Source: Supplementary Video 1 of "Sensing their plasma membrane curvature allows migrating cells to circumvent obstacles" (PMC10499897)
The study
The authors use immune-like human HL-60 cells, differentiated with DMSO into motile neutrophil-like cells (dHL-60), to study plasma membrane shape, the BAR domain protein Snx33 and actin during migration.

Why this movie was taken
It is part of the basic description of membrane topography in live cells, before any Snx33 perturbation. One dHL-60 cell, with no genetic change mentioned, is stained with the membrane dye DiI and filmed by polarized TIRF microscopy, which sees only the membrane close to the glass. By the general protocol, cells sit on fibronectin-coated glass and are stimulated with 10 nM fMLP. The same cell is shown twice: p-polarization (upper) and s-polarization (lower). In general, p-polarized light favours DiI in membrane tilted away from the glass plane, and s-polarized light favours membrane parallel to it. Contrast appears inverted (darker means more signal). The printed clock runs from 0 to 80 s over 21 frames, about 4 s apart. Scale bar 10 µm.

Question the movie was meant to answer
How is the basal plasma membrane shaped in a migrating cell, and does this vary over space and time?

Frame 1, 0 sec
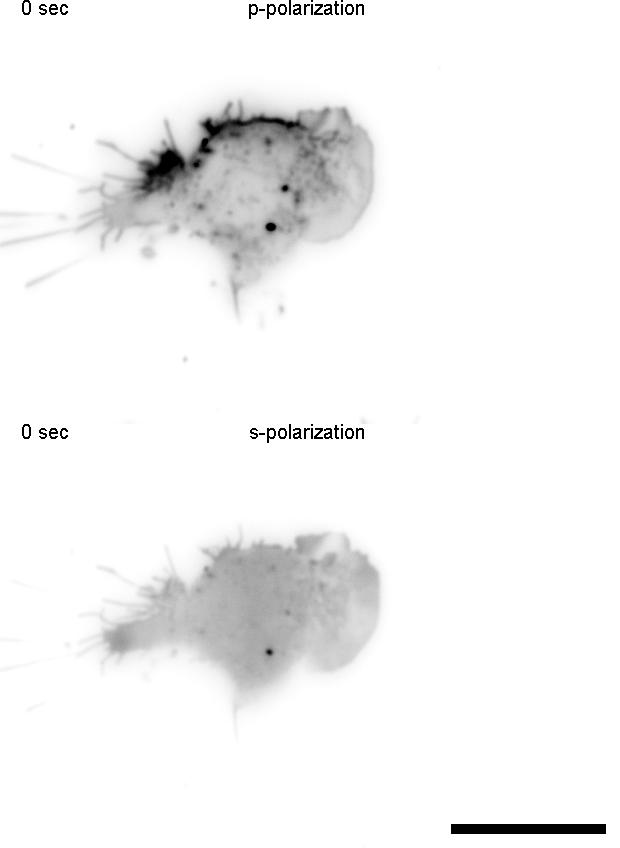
This neutrophil-like cell crawls by dividing its labour. In such cells, chemoattractant signalling through Rac and Arp2/3 builds a branched actin sheet that pushes the front forward, while RhoA and myosin II contract the rear and peel it off the fibronectin. The plasma membrane is bent by both, and curvature-sensing BAR domain proteins such as Snx33 can bind it and feed back on actin. The experiment asks where the basal membrane lies flat and where it tilts, with DiI reporting membrane orientation rather than any protein.

The cell is already polarized. A broad, smooth-edged lamellipodium lies opposite a narrow tail trailing long, thin fibres, probably retraction fibres still stuck to the substrate, so I expect it to advance lamellipodium-first. Its underside is not uniform. The s signal is even beneath the cell body, as expected of membrane lying along the glass, but about a third weaker under the lamellipodium, so that sheet is probably less closely or less flatly applied. The p signal is strongest along one flank of the body and one side of the tail, where membrane probably turns steeply upward or folds; the opposite flank is drawn out into a corner ending in a single fibre. The body's centre and the lamellipodium are comparatively smooth in p, but between them the membrane carries a dense patch of p-bright puncta and short ridges, suggesting small folds or invaginations. The roundest, most intense spot shows in both polarizations, so it may be a dye-rich vesicle or aggregate instead.

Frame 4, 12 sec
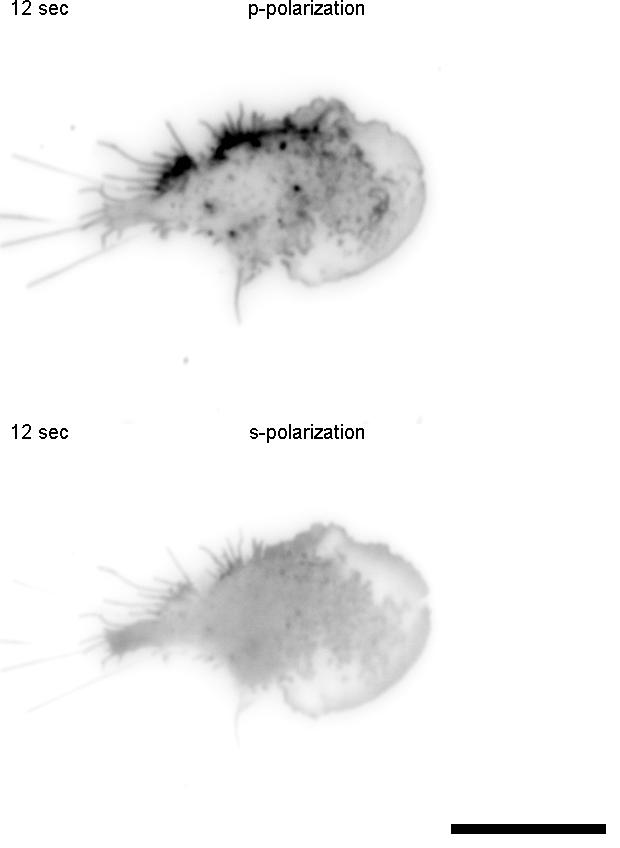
The cell is advancing lamellipodium-first, as expected. Its front gains about 3.4 µm in 12 s at a fairly steady 0.25–0.35 µm/s, a pace consistent with Arp2/3-driven actin pushing on the membrane. The tail tip and its long fibres stay anchored, so the cell stretches rather than translocating as a whole.

The lamellipodium loses about a third of its s signal, mostly within the first 4–8 s, while its p signal hardly falls outside a few paler pockets; a thin rim stays stronger. Simple lifting would dim both, so this membrane has probably risen off the glass and also become sloped or rippled. Behind it, the ragged edge of the s-stronger, puncta- and ridge-filled zone spreads forward, nearly reaching the rim at its centre. I read this as patchwise settling onto fibronectin, with folds or pockets left between contacts.

The p-bright flank draws inward by about 1 µm and leaves spikes outside, probably retraction fibres pulled out by contraction. The round spot slides rearward by about 1 µm and has lost its s signal by 8 s; after that it cannot be followed with confidence. This favours a mobile vesicle over fixed topography.

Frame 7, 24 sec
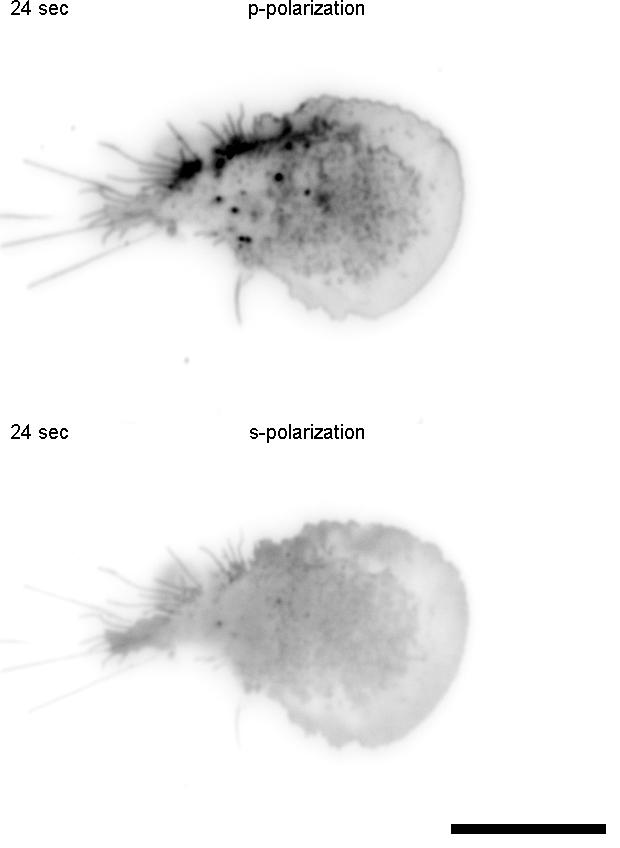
The cell is now spreading sideways while it advances, so its lamellipodium rounds out into one broad fan. The leading edge moves about 2.4 µm at a steady 0.2 µm/s, slower than before, and the lamellipodium pushes out by about 2 µm on the side opposite the p-bright flank. The front notch disappears, probably as branched actin growth evens out along the margin. The tail tip stays anchored, but the corner behind the expanding side withdraws to a thin neck on its fibre, so the rear is partly letting go there.

The pale pockets under the lamellipodium fill in with both s and p signal. Since both rise two- to threefold, this membrane has probably come closer to the glass rather than only changing tilt, supporting the settling idea. The textured zone follows the front, but its ragged edge becomes rounder and its coarse front ridges give way to finer mottling. A smooth band about 2.5–3 µm wide remains ahead, so small-scale folding probably develops or persists behind new protrusion.

The p-bright flank stays intense as small lobes bulge between its spikes. Several intense round spots now occupy the rear half; they rearrange within seconds, consistent with vesicles or short-lived invaginations.

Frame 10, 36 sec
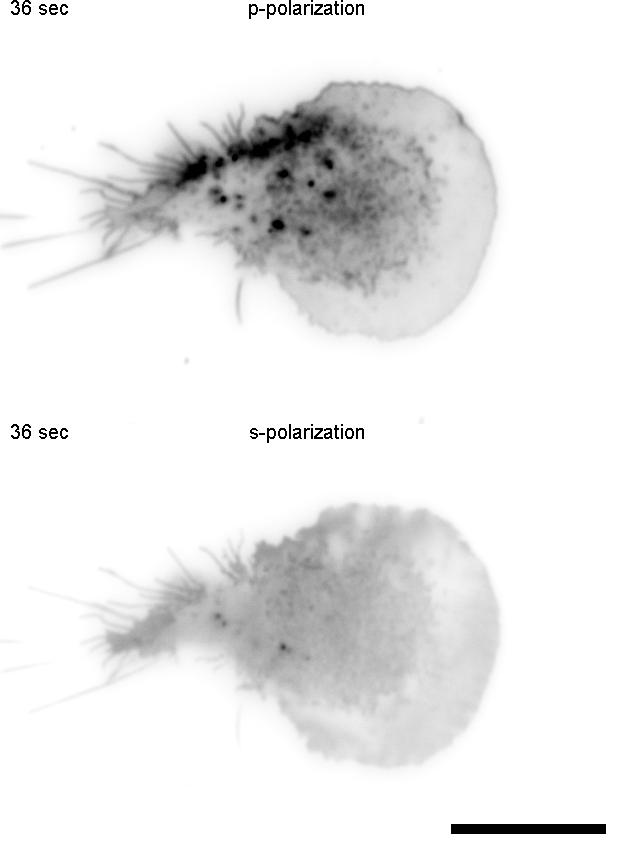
The cell now protrudes faster than its textured basal zone advances. Branched actin probably keeps pushing the front forward by about 2.1 µm (a steady 0.18 µm/s), and the fan broadens on both sides while the tail stays anchored. The corner on the side opposite the p-bright flank parts from its fibre by 32 s and leaves it on the glass, so the cell releases part of its side while the tail tip holds. The edge of the puncta and short ridges gains only about 1 µm, so the smooth band widens from about 2.6 to nearly 4 µm; the zone does not trail the front at a fixed distance. Pale s patches persist or reopen in the band, suggesting incomplete, reversible settling. A brief kink in the leading edge becomes a short p-bright rim segment, possibly a small ruffle.

The p-bright flank fills its gap and becomes nearly continuous, consistent with rear-side membrane gathering into folds, probably under myosin-driven contraction. Round spots multiply in the rear half. One close pair moves forward about 2.7 µm in 8 s, and by 36 s its members merge into one p body; s still shows a main spot with a shoulder, so fusion is not shown. Since the pair outpaces the front, it is probably a vesicle cluster carried in the cytoplasm.

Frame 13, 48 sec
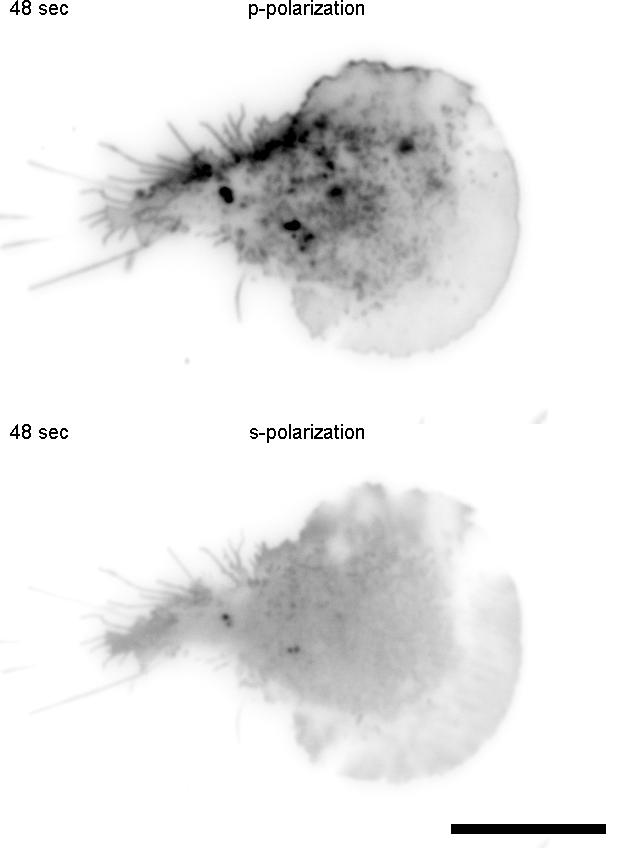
The cell keeps advancing, but its lamellipodium no longer holds all of its membrane against the glass. The front slows to about 0.12 µm/s and moves 1.4 µm, while the fan widens by 1.0–1.4 µm on each side and the tail stays anchored. Two gaps open, near the former kink and on the opposite rear shoulder. Both begin by 44 s and are deeper by 48 s. Since p and s fall together there, with s reaching background at the kink, this membrane has probably lifted out of the evanescent field. Beside the kink, the margin becomes ragged and p-bright, consistent with membrane curling upward into ruffles. Local loss of adhesion could explain both changes.

Between 44 and 48 s the rest of the smooth band also changes. Just ahead of the s-rich zone, s falls by about half while p hardly drops, so the zone gains a sharp front border. Lifting alone should dim both, so this membrane has probably risen and become sloped or folded.

The zone now roughly keeps pace, so the band stays near 4–4.5 µm wide. The p-bright flank thins and dims, suggesting partial unfolding. Two intense rear bodies enlarge by 40 s, then barely move, so they could be clustered vesicles or deep invaginations. A new p spot appears farther forward.

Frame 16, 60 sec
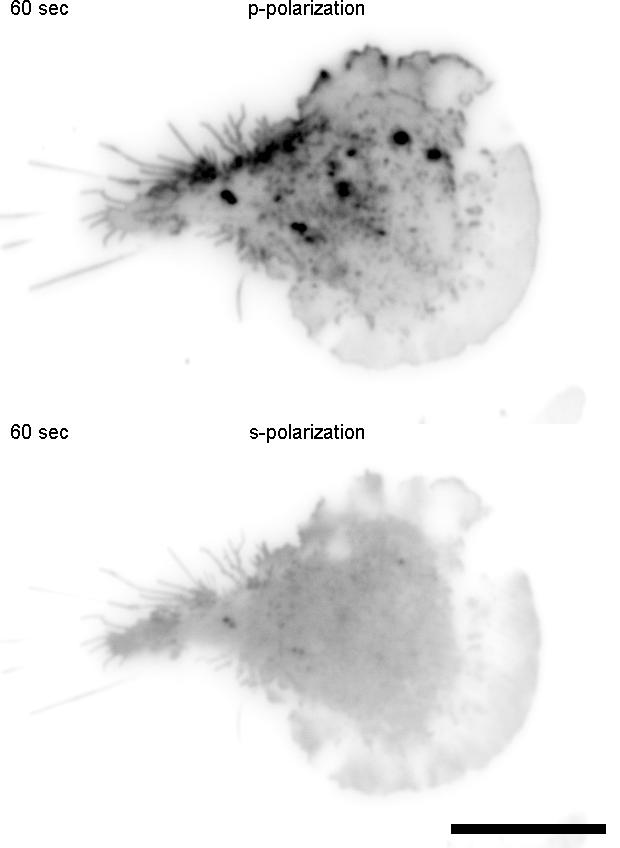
The cell's front is now pulling ahead of its adherent base. The leading edge advances at about 0.1 µm/s, gaining about 1.3 µm, while the front border of the textured, s-rich zone barely moves. The smooth band therefore widens to about 5.5 µm, and zone and front are again uncoupled. Between them s fades further, to about a fifth of the rim's level in the central band, while p stays nearly constant. The lamellipodium is therefore probably arched off the glass but also tilted or folded, since height alone would dim both, and it is grounded mainly near its rim.

Within this band, small p-bright puncta and rings, sparse at 52 s, become distinct by 56 s and multiply by 60 s, with faint s spots in the same places. A ring fits membrane dipping to touch the glass, flat at its centre and sloping around it, so these may be new contacts; pits or vesicles remain possible.

The gap beside the former kink deepens into a cleft that nearly splits the fan, and the side lobe's ruffled margin grows more p-bright. A p-bright border sharpens along the cleft, where the adherent membrane probably turns upward. Just behind it, two spots become compact but hardly move, favouring docked vesicles or invaginations over cargo carried forward.

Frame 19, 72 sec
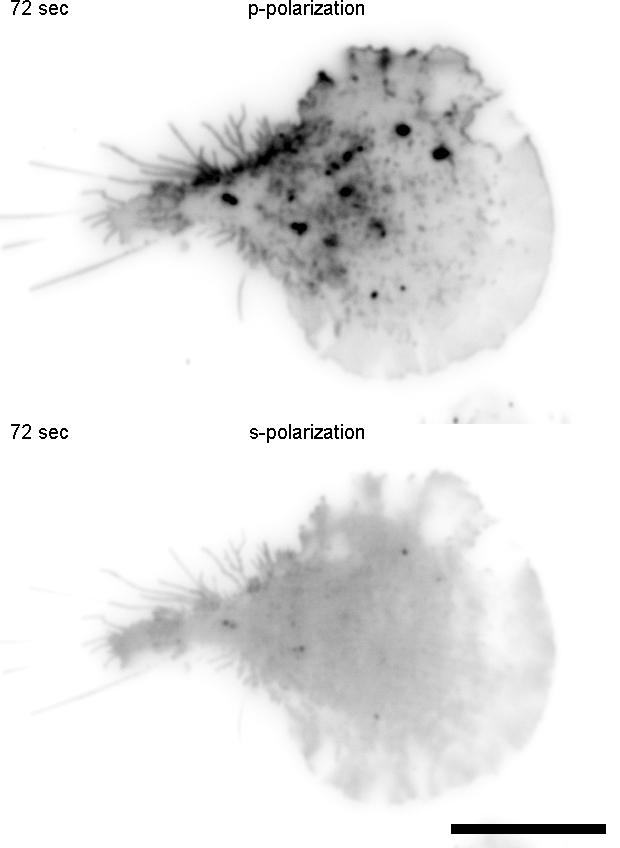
The cell's adherent base is beginning to catch up with its front, which slows again to about 0.08 µm/s and gains roughly 0.9 µm while the tail stays anchored. Weak s signal spreads about 1.5–2 µm into the smooth band, so its sharp border becomes a diffuse gradient, but the full-strength s zone gains only 0–1 µm. The weak signal advances where puncta and rings lay at 60 s, and the rings fade as s rises, which favours my reading of them as early contacts that widened and merged. A pale strip still separates the zone from the rim, so settling remains incomplete. On the side opposite the p-bright flank, the fan's margin divides into alternating strong and pale radial s bands, so contact there is probably uneven too.

The cleft narrows as weak p signal bridges toward the side lobe, but s stays low there, so this membrane is probably still raised. The p-bright border behind it breaks up as the base flattens, while ridges sharpen in the ruffled lobe.

Fine p texture is now concentrated in the rear half. Two new compact spots appear on the side opposite the p-bright flank by 68 s, one also visible in s, so they may be vesicles or pits. What is probably a second cell, faint in p, pushes to within about 2 µm of that side by 64 s, without visible contact.

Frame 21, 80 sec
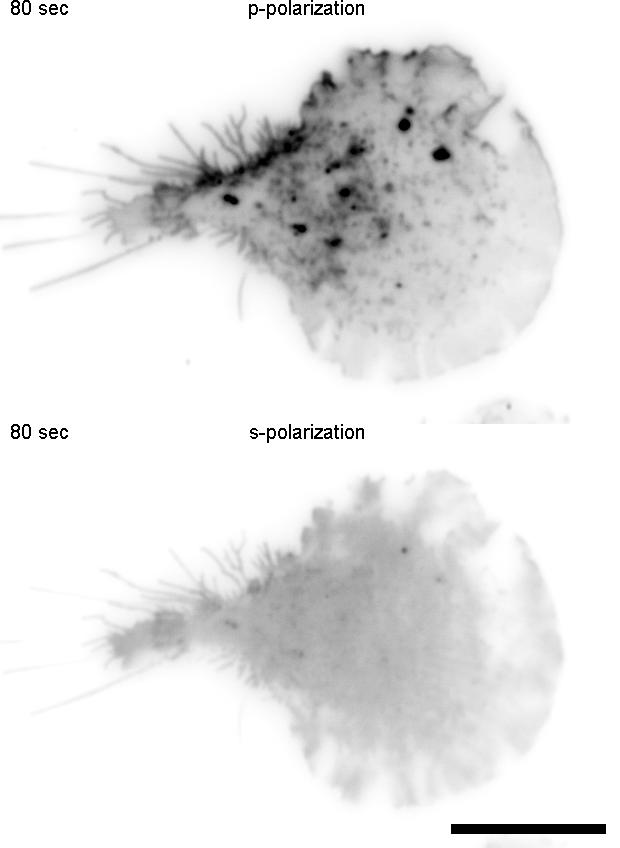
The cell's advance keeps slowing: the front gains about 0.5 µm (0.06 µm/s) while the tail stays anchored. Over 80 s the front has advanced roughly 12 µm from that nearly fixed tail, and the cell's basal footprint has grown about two and a half times, so the cell has stretched and spread. Rising membrane tension or tail adhesion may now restrain actin-driven protrusion, though neither is measured. In other neutrophil-like cells, raised membrane tension limits actin assembly, and stronger adhesion slows tail retraction and cell advance [PMC4900667].

The side lobe may be settling, as s rises slightly in its pale interior. Its forward corner extends toward the main front as a sharp p-bright point, narrowing the mouth of the cleft. Low s inside the cleft, like the pale strip behind the rim, suggests incomplete settling. The neighbouring cell stays about 2 µm away.

The compact spots on the side opposite the p-bright flank prove short-lived: s signal is lost by 76 s and only one faint p spot remains at 80 s, favouring vesicles or transient pits. A small satellite appears beside a large forward spot. Fine p texture still dominates the rear half, so basal topography varies from front to rear and over seconds, though DiI cannot show what shapes it.

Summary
A migrating neutrophil-like cell must push its front out, bring new membrane onto the substrate and release its rear. From other work, branched actin drives the first step and myosin II contraction the last; neither is labelled here. Over 80 s this cell advanced its front about 12 µm, slowing from roughly 0.3 to 0.06 µm/s. Its tail stayed anchored and its footprint grew about two and a half times, so it stretched and spread more than it translocated; only a side corner let go, parting from its fibre by 32 s. By 24 s the lamellipodium was a broad fan with a textured basal zone following behind. The two then advanced unevenly: the smooth band between them widened to about 5.5 µm by 60 s, and weak s signal spread into it by 72 s. From 44 s gaps opened where both signals fell, probably because membrane lifted. A cleft formed beside a ruffled lobe, deepened by 60 s and partly narrowed by 80 s. The slowing may reflect tail adhesion or membrane tension; in other neutrophil-like cells, tension limits actin assembly and strong adhesion slows tail retraction [PMC4900667]. It began well before a second cell came within about 2 µm at 64 s.

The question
The basal membrane is not a uniform flat sheet. Its leading band is comparatively smooth but often loses s while p hardly changes (4–12 s and 48–60 s), so it is probably raised and also sloped or folded. The central base is broadly flat with fine puncta and ridges, and the rear flank and ruffled lobe are strongly p-bright, consistent with steep or folded membrane. This pattern changes over seconds: fine p texture lies close behind the front at 0 s, fills the centre at 24 s and dominates the rear half by 80 s. The movie clearly shows spatial and temporal variation, but only partly defines shape. Without a calibrated p/s ratio, tilt, height and dye amount remain mixed. The front sits slightly farther forward in s while it is fast, so s was probably taken about 1 s after p, and this is one cell.

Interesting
1. Puncta and rings, with faint s spots in the same places, preceded the spread of weak s signal (60–72 s). They may be early contacts that widened and merged. Moderate confidence; pits or vesicles could coincide. Test by interference reflection microscopy with an integrin or paxillin marker, asking whether rings predict later contact.

2. Large p-bright bodies in the rear half moved less than 1 µm relative to the glass from 48 to 80 s while the front gained about 2.5 µm; one farther forward drifted about 1.4 µm toward the side lobe. They may be docked vesicles or invaginations held at the base. I am confident the rear ones stayed put, but not of their identity; the stationary rear could suffice. Test with a membrane-impermeant quencher of surface dye, endocytic markers and correlative electron microscopy.

3. One rear flank stayed p-bright throughout, most extensively at 36–40 s, and the opposite flank did not. This could mean one-sided contraction or membrane storage. Low to moderate confidence, because directional p illumination might favour one side. Test by rotating the illumination azimuth, then imaging myosin II and inhibiting it.

